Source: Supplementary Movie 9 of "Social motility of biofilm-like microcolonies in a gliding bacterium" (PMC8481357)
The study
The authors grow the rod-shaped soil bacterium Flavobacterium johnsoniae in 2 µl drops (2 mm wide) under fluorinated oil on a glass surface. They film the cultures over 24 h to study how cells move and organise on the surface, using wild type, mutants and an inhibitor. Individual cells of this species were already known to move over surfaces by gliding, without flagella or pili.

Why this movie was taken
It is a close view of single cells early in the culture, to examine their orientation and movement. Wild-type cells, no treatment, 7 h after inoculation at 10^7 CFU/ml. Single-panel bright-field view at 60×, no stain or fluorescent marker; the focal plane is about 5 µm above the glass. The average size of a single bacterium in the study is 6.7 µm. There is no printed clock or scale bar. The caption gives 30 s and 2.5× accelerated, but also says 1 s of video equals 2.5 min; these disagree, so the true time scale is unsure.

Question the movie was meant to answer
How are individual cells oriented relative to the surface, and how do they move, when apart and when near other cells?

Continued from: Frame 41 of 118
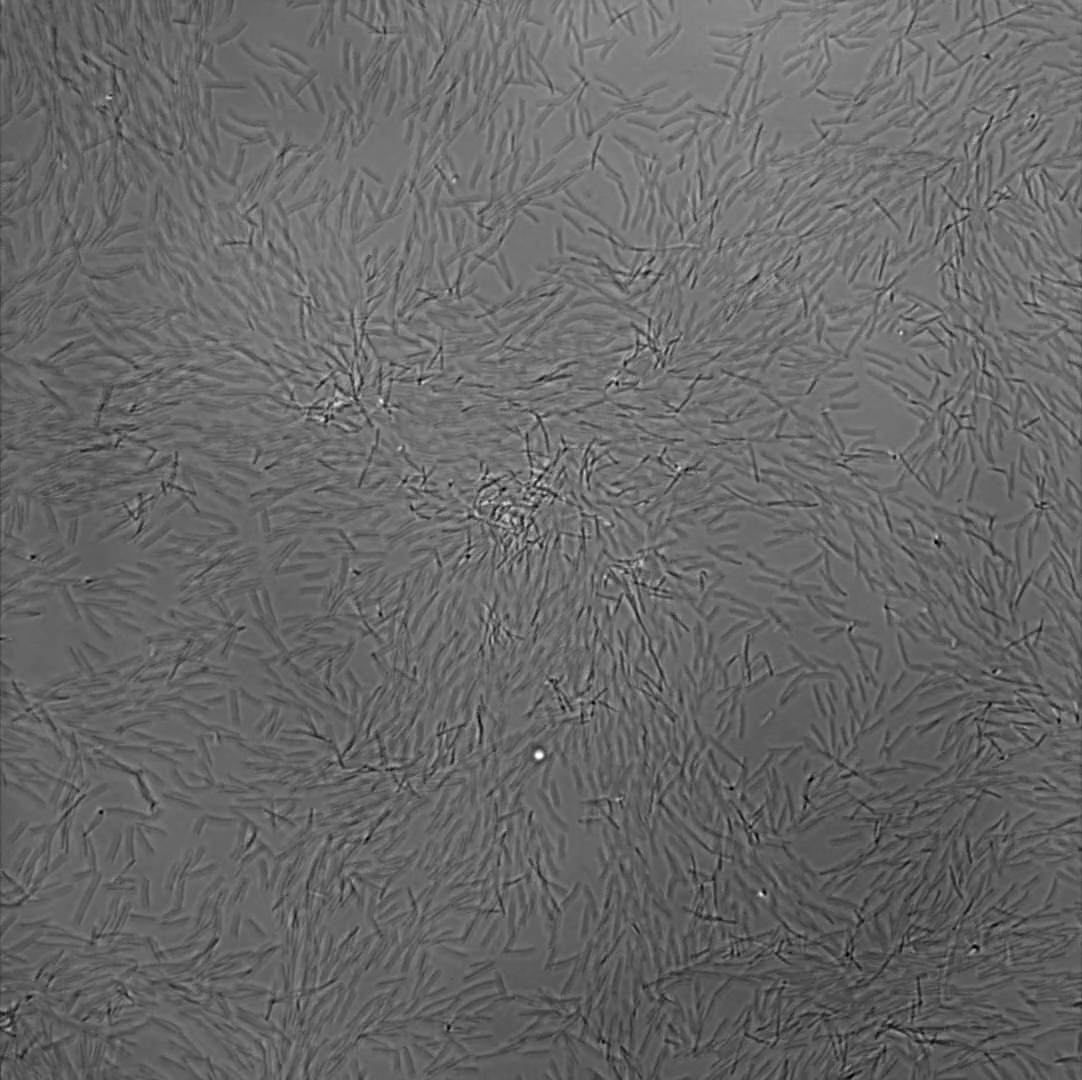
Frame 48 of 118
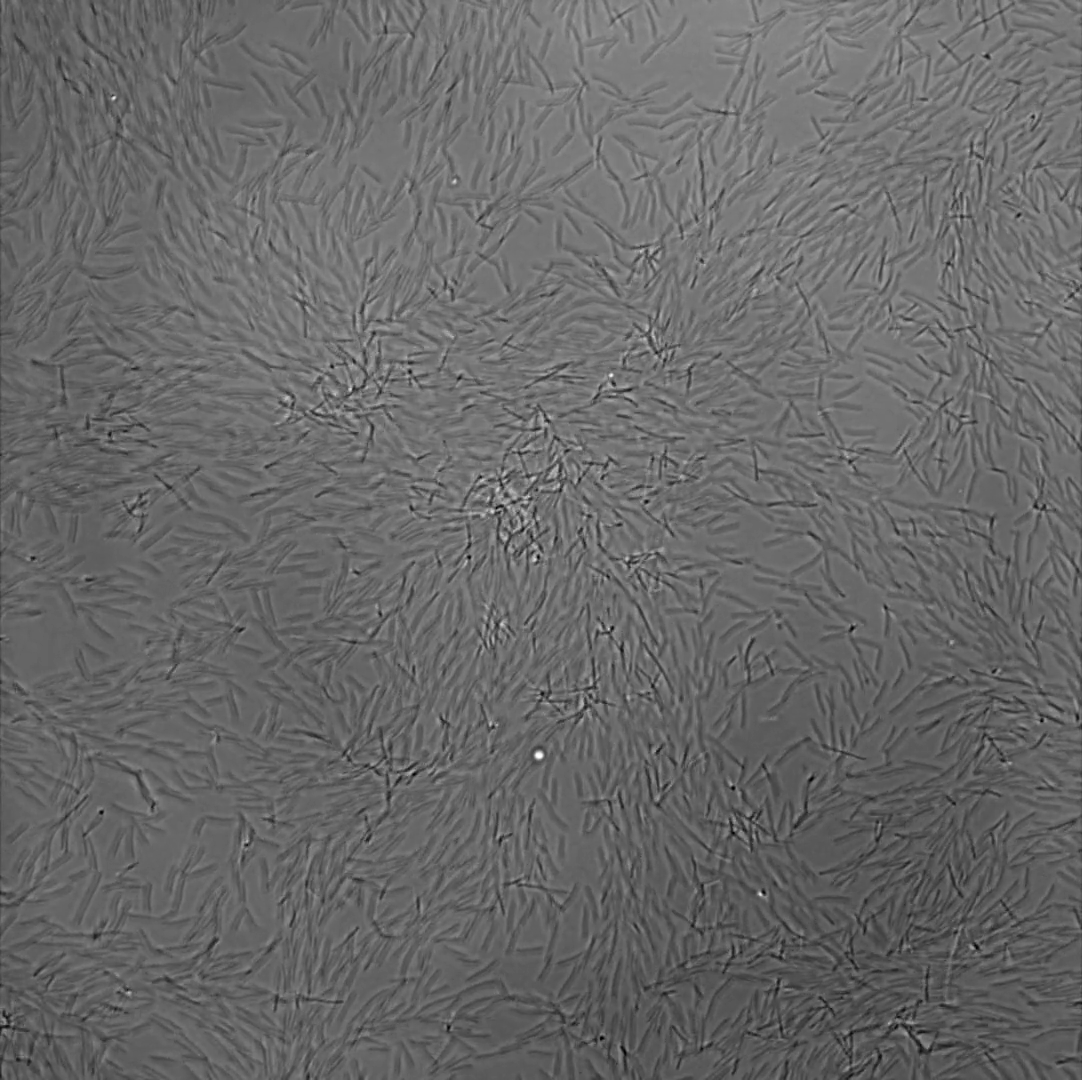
The raised groups swing between steep and flatter states without the flat layer reorganising. In the central tangle, the core first gains bright spots, as expected if more cells tip toward upright, then loosens into an open mesh of crossed rods running toward its upper right. Several cells therefore probably lean back within one cycle while others stay lifted, though changes in height through focus could contribute. The tangle to its upper left also trades bright spots for crossed rods.

The group to the lower right, which I had described as keeping its rods fanned downward, loses most of that fan and becomes a smaller knot of crossed cells. Its site outlasts the arrangement of its members. The small group directly below the central tangle barely changes, so turnover differs between sites, perhaps with local crowding or adhesion. Well to the lower right of the debris, crossed dark rods gather into a denser mesh, while neighbouring flat streams keep their headings.

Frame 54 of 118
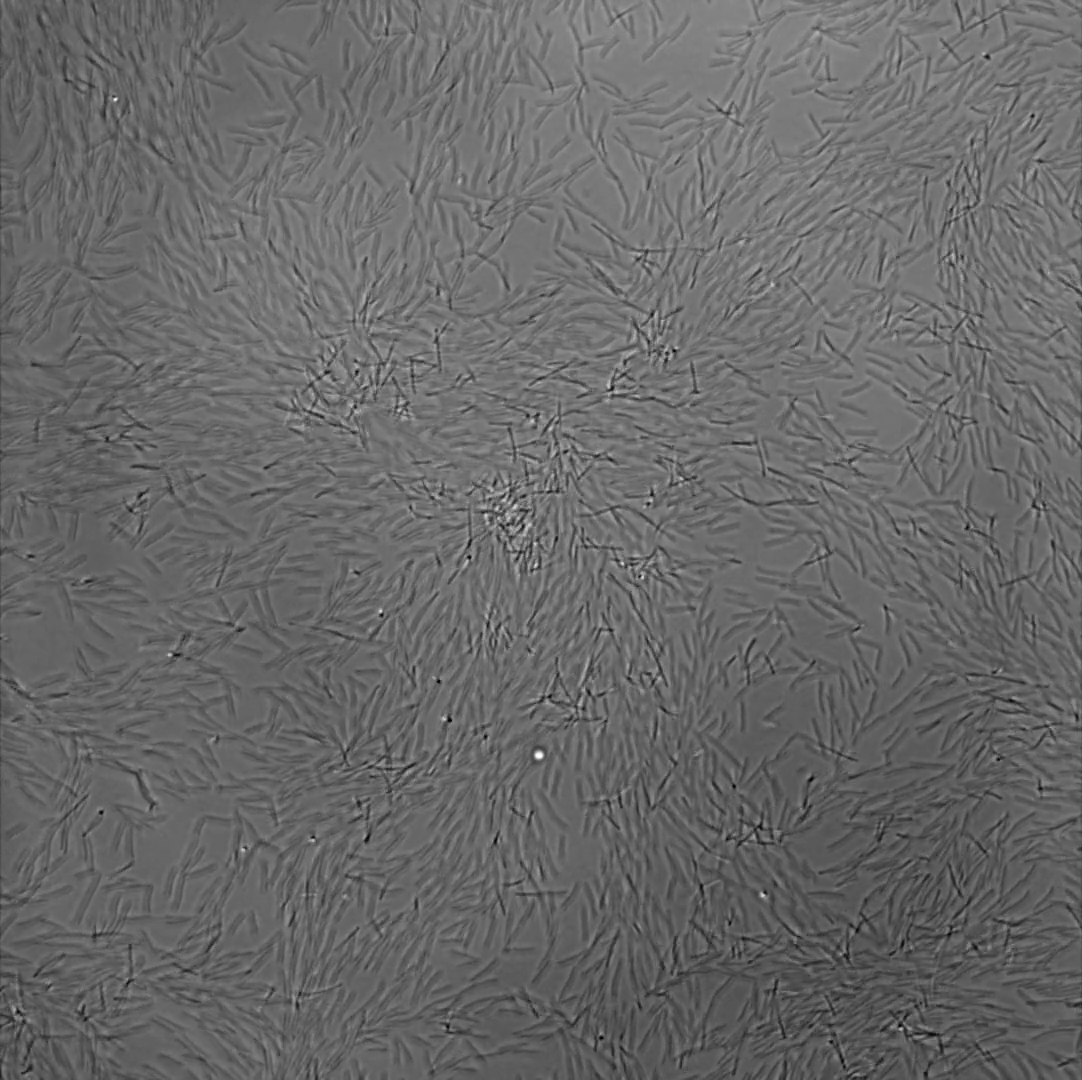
More single cells stand up without any tangle around them. To the upper left of the round debris, a short, dark, raised rod is replaced at nearly the same place by a compact spot that stays to the end of the interval. A second spot, farther up and left, also holds its place, as it has since early in the movie, changing only between a spot and a very short rod. A third between them comes and goes. Rods pivoting on one pole until seen nearly end-on would explain this best, with the third cell perhaps rocking, although a rounded cell or small particle could look similar. Crowding into a tangle is therefore probably not required for standing.

In the central tangle, the open mesh draws in to a denser spotted core at its lower left, while the rods toward its upper right thin into looser crossings. Cells there have probably tipped steeper again, repeating the earlier cycle. The tangle to its upper left briefly gains bright spots, then returns to crossed rods. Most of the flat streams keep their headings.

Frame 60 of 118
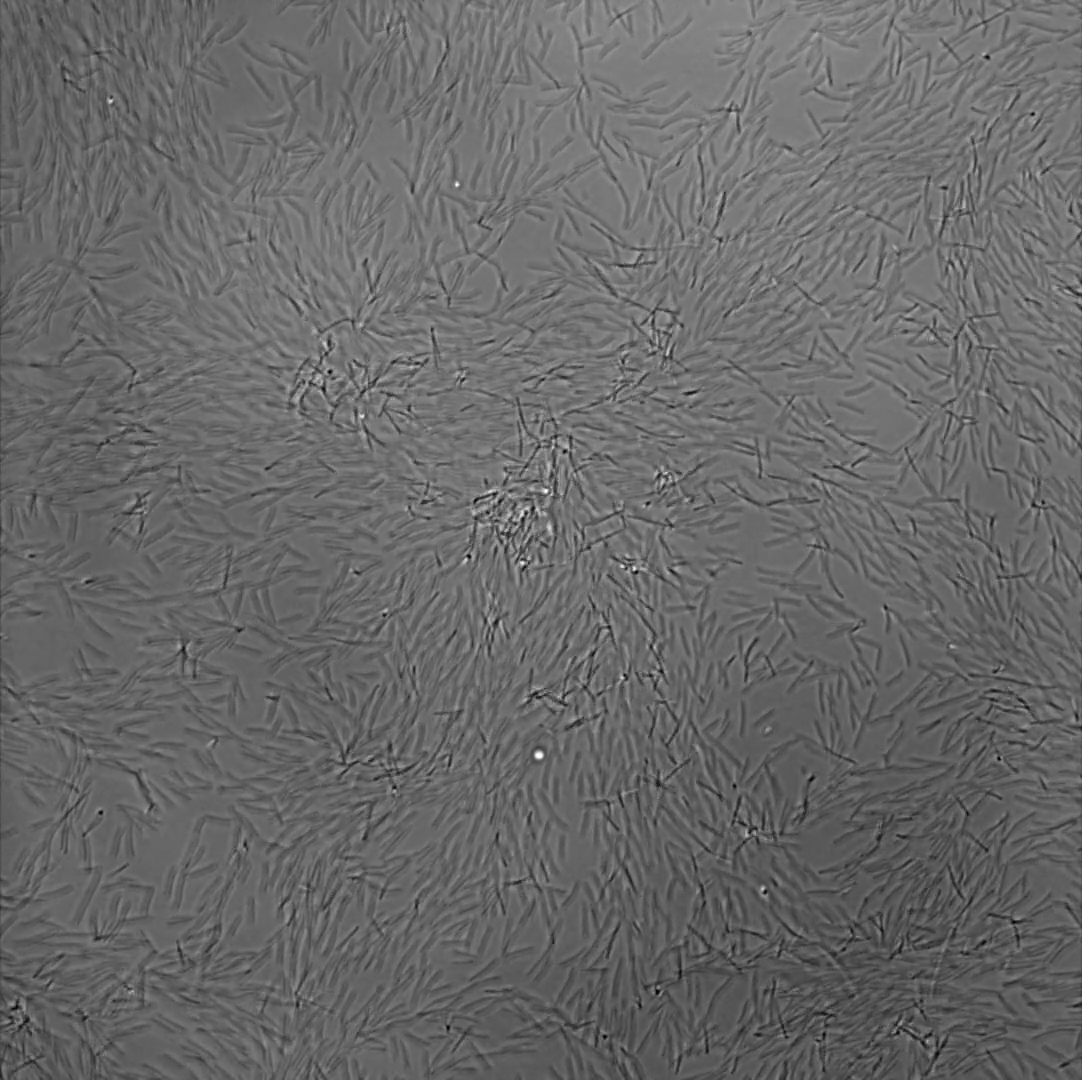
Standing proves reversible for one isolated cell and lasting for another. Of the compact spots up and left of the round debris, the one that had just replaced a short rod gives way almost at once to a rod at nearly the same place, which then changes heading slightly. A spot becoming a rod in place is what a cell tipping down from one pole would show, and it weakens the rounded-cell or particle reading for that one. The spot that came and went has gone, but the farthest one still stands, so isolated cells differ widely in how long they stay up.

Just right of the central tangle, loosely crossed rods draw into a tight bright-spotted group, probably several cells steepening together. Far to the left, rods now radiate from a site that held a single spot, so neighbours may have lifted beside it. The central core loosens and broadens, with longer rods wrapping its left side and a near-parallel bundle on its right. Most flat streams keep their headings, so tilting is not yet reorganising the layer.

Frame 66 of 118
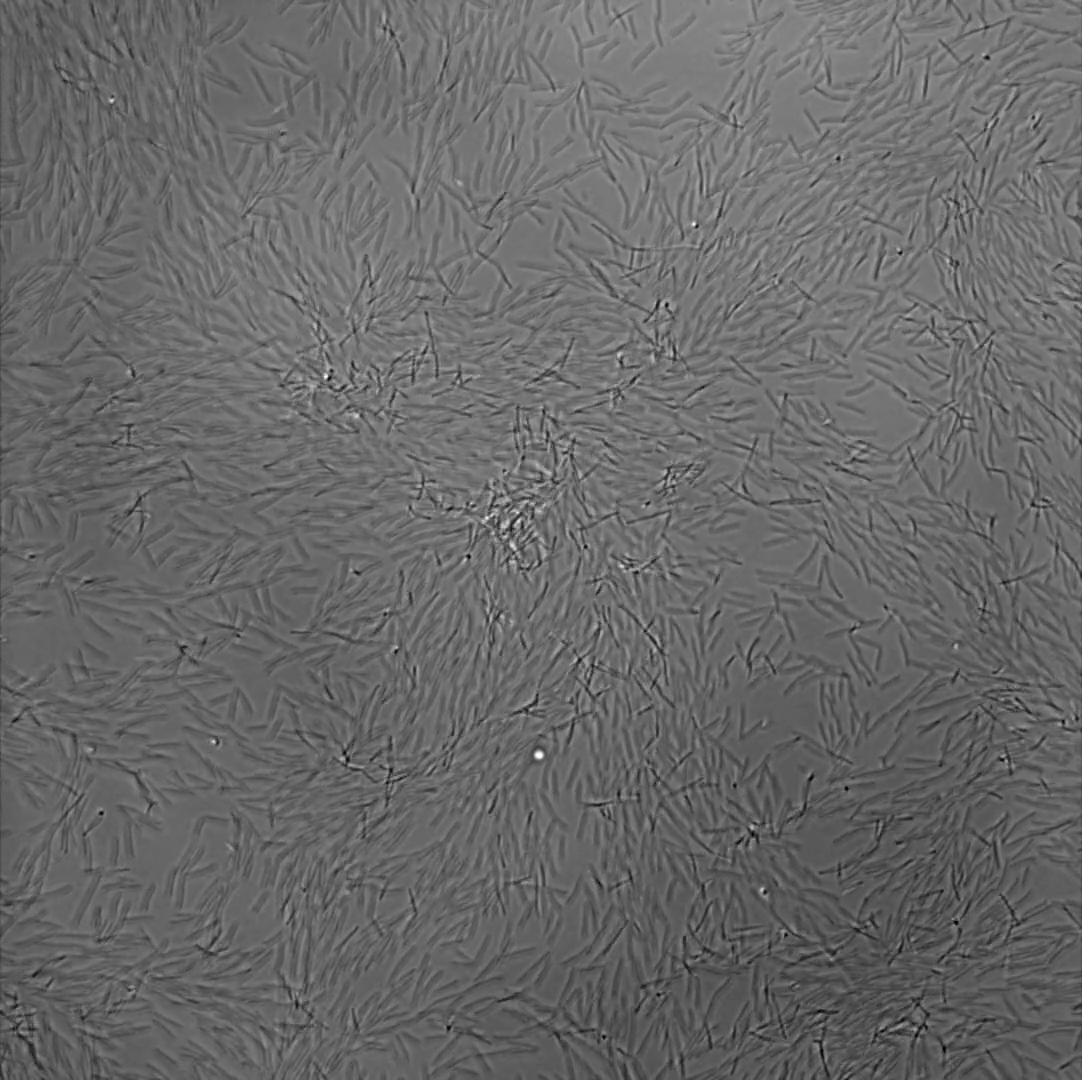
The lifted cells mostly lean back toward the glass in this interval, and one group shows them realigning as they descend. Just right of the central tangle, the tight bright-spotted group opens into a small bundle of dark, roughly parallel rods, as expected if steep cells tip over and steric contact lines up their bodies. The group at the tangle's lower right also trades spots for crossed rods, and the far-left star shrinks to a few rods, so its shared hold was brief.

The central core loses its largest spots but stays in place as a finer mosaic extending downward, probably because crowding keeps some members steep. Above the debris, crossed rods string out into a chain, then end as a small star with looser crossings beside it.

Standing continues elsewhere: well above and right of the central tangle, a short raised rod is replaced by a compact bright spot that then stays. A rod giving way to a spot in place is better explained by a cell tipping upright than by an arriving particle. Flat streams keep their headings.

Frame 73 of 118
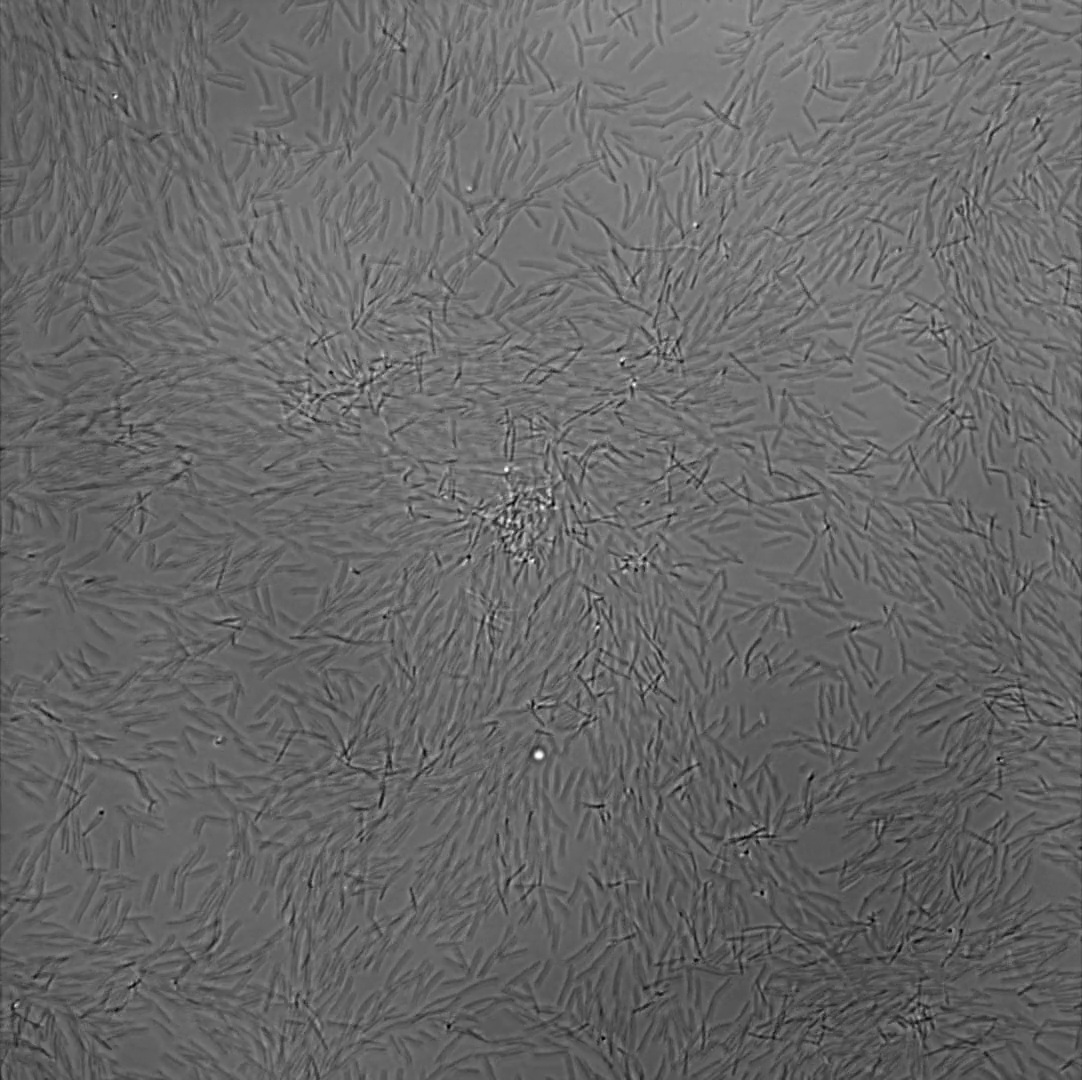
The central tangle steepens again while several neighbouring groups lean back, so each site seems to cycle on its own schedule rather than answer one drop-wide cue. Its core first keeps an open mesh of crossed rods, then tightens over the later frames into a compact mosaic of bright and dark spots, as expected if its crowded members tip toward upright, although a height change through focus could contribute. A bright spot also settles just above the core and persists, perhaps one newly standing cell.

Meanwhile, the parallel bundle on the tangle's right spreads into crossed rods, so its alignment was brief. Above the debris, the star opens into an angular frame, repeating its earlier transition. The bright-cored group to the debris's lower right becomes longer, flatter rods. The isolated spot well above and right of the tangle has not moved; because a raised rod preceded it there, a cell standing steadily on one pole remains the better reading. Most flat streams keep their headings.

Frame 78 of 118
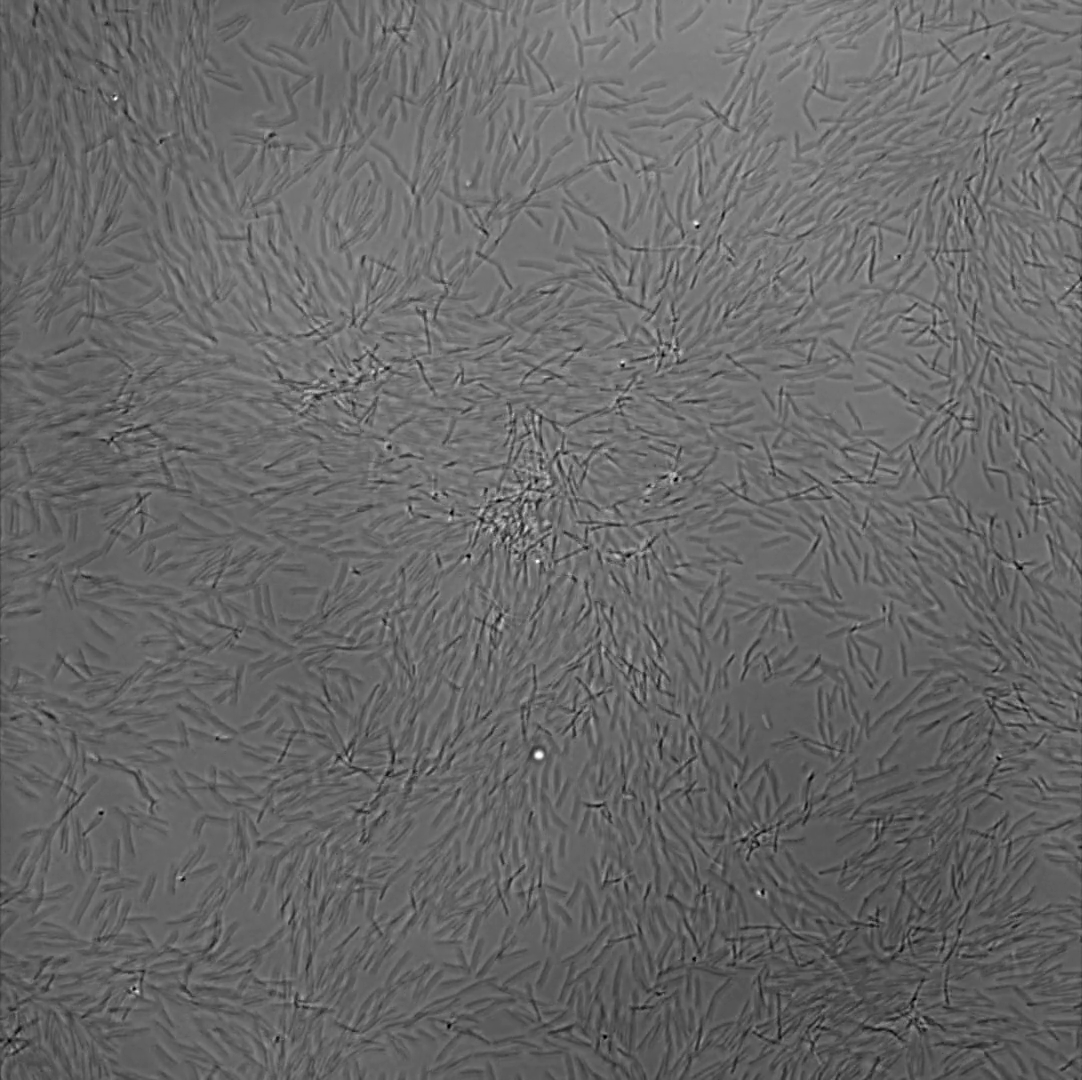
The central tangle reaches farther along its upper side, perhaps the first hint that lifted cells recruit neighbours. Its compact core loosens into crossed dark rods, while a fine mesh fills the space between it and the upright-running rods above by the end. Neighbours there may have been levered off the glass, though core cells leaning outward would also spread the footprint without adding members. The bright spot just above the core, which I called persistent, is gone almost at once, so that cell, if it was standing, stood only briefly.

Nearby groups again change independently. The crossed rods to the tangle's right become a small bright-spotted knot, probably by steepening, while the lower-right group trades its spots for longer rods. The tangle to the upper left gains spots, then flattens into a band of roughly parallel rods, so contact may align cells as they descend. Above the debris, the angular frame breaks into loose crossings. Most flat streams keep their headings.

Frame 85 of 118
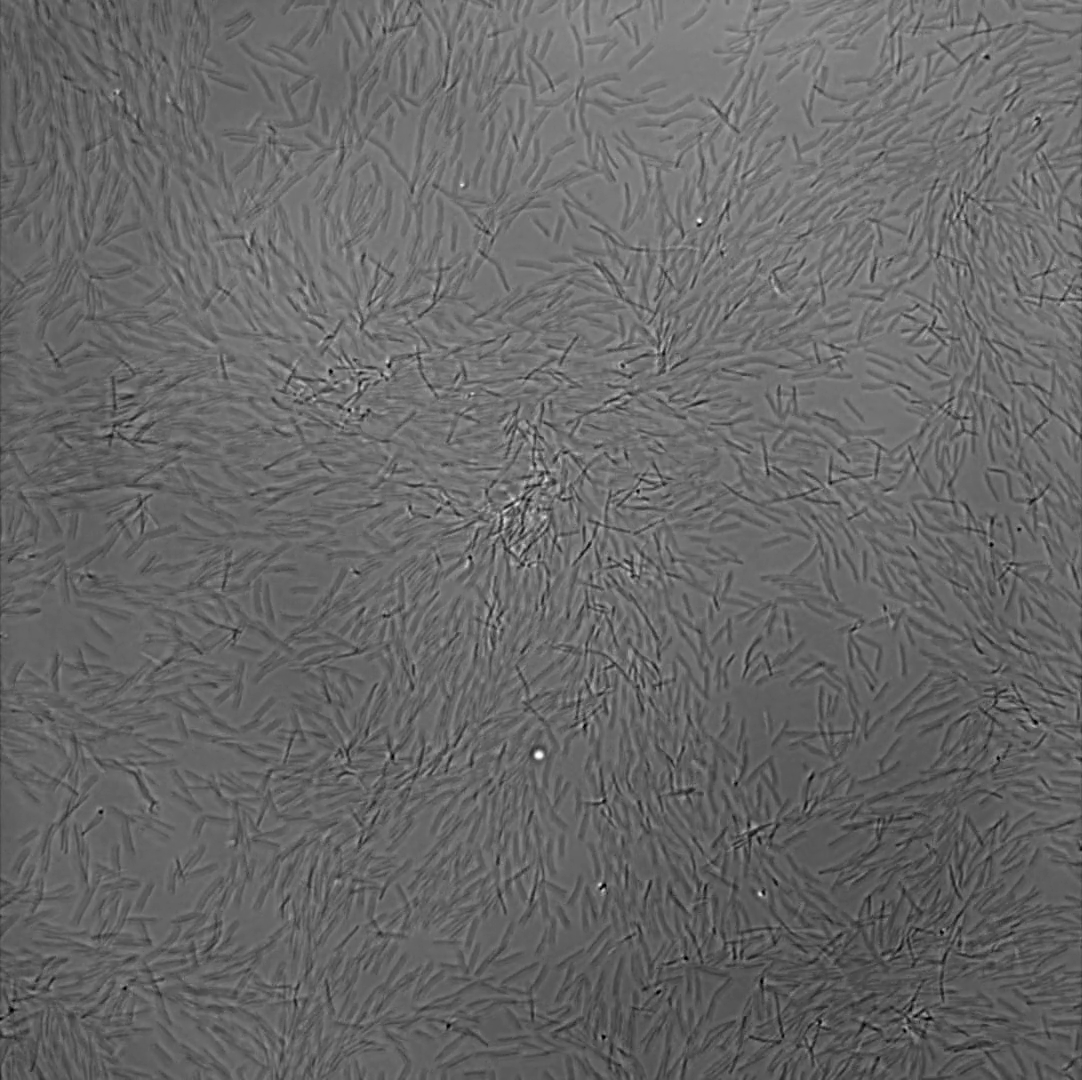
The upward reach of the central tangle does not hold, which weakens my hint that lifted cells were recruiting neighbours. Its core and upper mesh first gain bright spots, as expected if members steepen. By the end the spots fade, the core narrows to dark crossed rods, and only sparse rods remain above. Cells there probably leaned back or slid out, so the footprint swells and shrinks with tilting rather than growing steadily.

The group to the tangle's right shows a fuller cycle: its knot separates into several distinct spots, probably cells each near upright, which then give way to crossed rods at the same place. Standing side by side without touching suggests each cell can hold by its own pole. The band in the upper-left tangle soon breaks into spots and crossings, so its alignment was brief, while the bright-cored group to the debris's lower right flattens into near-parallel rods. Most flat streams keep their headings.

